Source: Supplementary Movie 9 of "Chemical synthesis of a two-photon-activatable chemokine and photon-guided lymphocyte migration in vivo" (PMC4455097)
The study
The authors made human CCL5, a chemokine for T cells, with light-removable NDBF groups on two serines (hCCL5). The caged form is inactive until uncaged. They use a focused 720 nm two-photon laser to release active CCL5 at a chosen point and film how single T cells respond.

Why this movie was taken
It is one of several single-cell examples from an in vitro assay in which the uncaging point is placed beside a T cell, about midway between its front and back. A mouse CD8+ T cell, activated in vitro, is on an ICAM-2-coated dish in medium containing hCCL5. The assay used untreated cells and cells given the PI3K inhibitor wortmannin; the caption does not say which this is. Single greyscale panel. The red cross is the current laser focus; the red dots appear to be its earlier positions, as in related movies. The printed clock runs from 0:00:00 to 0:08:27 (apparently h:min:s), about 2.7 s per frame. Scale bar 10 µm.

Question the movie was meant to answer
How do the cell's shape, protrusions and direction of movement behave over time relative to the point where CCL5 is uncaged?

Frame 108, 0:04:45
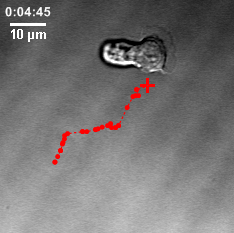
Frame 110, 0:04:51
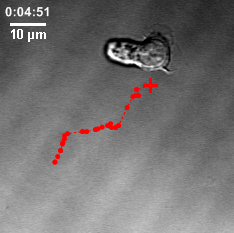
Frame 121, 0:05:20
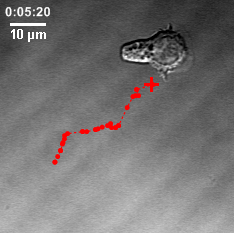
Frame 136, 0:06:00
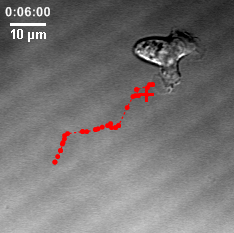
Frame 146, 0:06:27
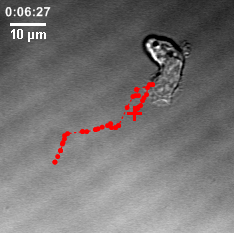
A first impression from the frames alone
A dish-fixed corner spike, passed by the nucleus, is revived as the new leading arm. Seen: a finger at the near corner holds almost the same dish position at 5:04, 5:17 and 5:20 while the nucleus slides past it. By 5:31 a tapered projection stands there. By 5:47 it is a lobe on a narrow neck, by 6:00 a granule-filled arm, and by 6:27 the only front. Inference: an adhesion or actin remnant of the old front may act as spatial memory, letting a polarised T cell turn by about 90 degrees without building a front on a quiet flank. It grew while the focus was stationary about 5 µm away, so CCL5 may have rescued it, but the cell forks its front at other times too.

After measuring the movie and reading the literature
T-cell side spike becomes its new front
In one event in one filmed T cell, a small side spike stayed within about 2 to 3 micrometres of one spot on the dish for about 27 seconds while the cell moved past it, then grew into the arm along which the cell turned roughly 90 degrees; whether the spot was "remembered" was not tested.

What could not be tested comes first. This is one event in one cell, without an actin or adhesion label, a laser control without caged CCL5, a matched quiet-flank comparison or a drift measurement (a check found only overlay marks). The cause is therefore open.

A migrating CD8+ T cell sheds spikes and ruffle edges from the corners of its front. The first reader saw one on the laser side that seemed to stay on the dish, be overtaken by the nucleus and become the arm along which the cell turned.

The sequence is real. Over frames 113-123 the tip stays within 1.9 by 2.8 µm, while over 111-121 the cell centroid advances about 3.7 µm. Prominence never drops below about 2.1 µm at 116-121. The spike then lengthens to about 5.4 µm, fills on one side, becomes a lobe at 131 and the only major front by 146. Motion turns by about 95 degrees. Against a single fixed finger: the forward finger of 109-112 flattens, with prominence 0.8 µm at 112, and a differently oriented one appears at 113-114. The site persists more securely than the finger. The nucleus passing is judged by eye.

Revival through spatial memory is not established. After 113 the spike never fully retracted, so continued growth of a surviving protrusion suffices. By eye, of at least seven spike or corner sites in this cell, four became lobes, one leading away from the laser, and three were lost. Only this one was seen to be passed and then grow. Movie 8's spike also becomes a lobe but moves steadily outward. Movie 7's laser-facing front has no clear spike, though a small corner point shows at frames 7-9. The passed-then-regrown sequence is thus 0 of 2 elsewhere.

CCL5's role is unsettled. The focus was still, 4.5 µm from the base, yet the spike grew about 74 degrees off it; a laser-side lamella opened from about frame 134.

The paper uses this cell as its C-turn example, and Fig. 3e outlines the arm at 05:56 without its history. The nearest opened paper describes about 20 s of pseudopod-position memory on the cell surface; others cover sensitive lateral edges, turning lamellae and overrun filopodia. Eight searches found no dish-anchored version in T cells, but one unlabelled event cannot support one. The useful test is actin and talin imaging of old spike sites against quiet flank at equal distance from the focus.

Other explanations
1. Adhesion or actin remnant acts as dish-fixed spatial memory (about 10%). For: the site stays within 1.9 by 2.8 µm for about 27 s while the cell advances, and regrowth starts there. Against: from 113 the spike never fully retracted, so nothing needs remembering; finger identity changes at 112-114; 3 of at least 7 sites were lost, including the corner sheet facing the laser; the passed-then-regrown sequence was seen once. Untested: adhesion, actin.

2. CCL5 directly drove the arm from the nearest flank, the spike being incidental (about 20%). For: laser side, 4.5 µm from a stationary focus; laser-side lamella from about frame 134; Movie 7's laser-facing front. Against: early growth about 74 degrees off the focus; a later spike site became a front away from it. Untested: no-cage control.

3. Artefact of drift, focus or overlay (under 5%). For: drift could not be checked, and the cross hides pixels. Against: tip, body and rear move differently in the same frames; no repeated frames.

4. Wortmannin effect: not testable; neither caption nor the passages read say whether this cell was treated.

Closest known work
NEAREST: PMC7877599 (passages read), memory in amoeboid cells. Same: the position of the last pseudopod is stored for about 20 s and favours a new one there; similar memories in neutrophils. Differs: position on the cell surface, not the dish; no T cells or uncaged chemokine. Left as new: one unlabelled T-cell example in which the site is dish-fixed for about 27 s.

PMC4455097 (source; passages, figure and supplement opened). Same: this cell, its arm and competing pseudopods. Differs: does not follow the spike before the arm.

PMC10553818 (passages read), pilot-pseudopod guidance in neutrophil-like cells. Same: sensitive lateral edges, selective keeping of pseudopods. Differs: optogenetic PI3K, no spike.

PMC5614560 (passages read), HL-60 lamellar pseudopods. Same: lamellae linked to turning; about 75% of pseudopods collapse into filopodia-like tangles. Differs: regrowth from a tangle not described in the passages read.

PMC4167701 (passages read), filopodia shaft adhesions in fibroblasts. Same: lamellipodia overrun anchored filopodia. Differs: slow spreading cells, no turning.

PMC10150694 and PMC12088397: abstracts only. Same: competing fronts. Differs: no spike history there.

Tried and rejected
Background-speck drift check: only overlay marks found. Automatic prominence at 104-111 and 113-115 rejected, one flank unsegmented. Threshold outlines over-reach into ruffles; used only for centroids. Rejected: that the arm began at a different, quiet flank site, and that spike-first fronts are unique to this event. Not run: spike-versus-naive-flank statistics (too few events), nucleus tracking, Movie 4 (opened; the 40 calls were then used up, so nothing further could be run for this revision).

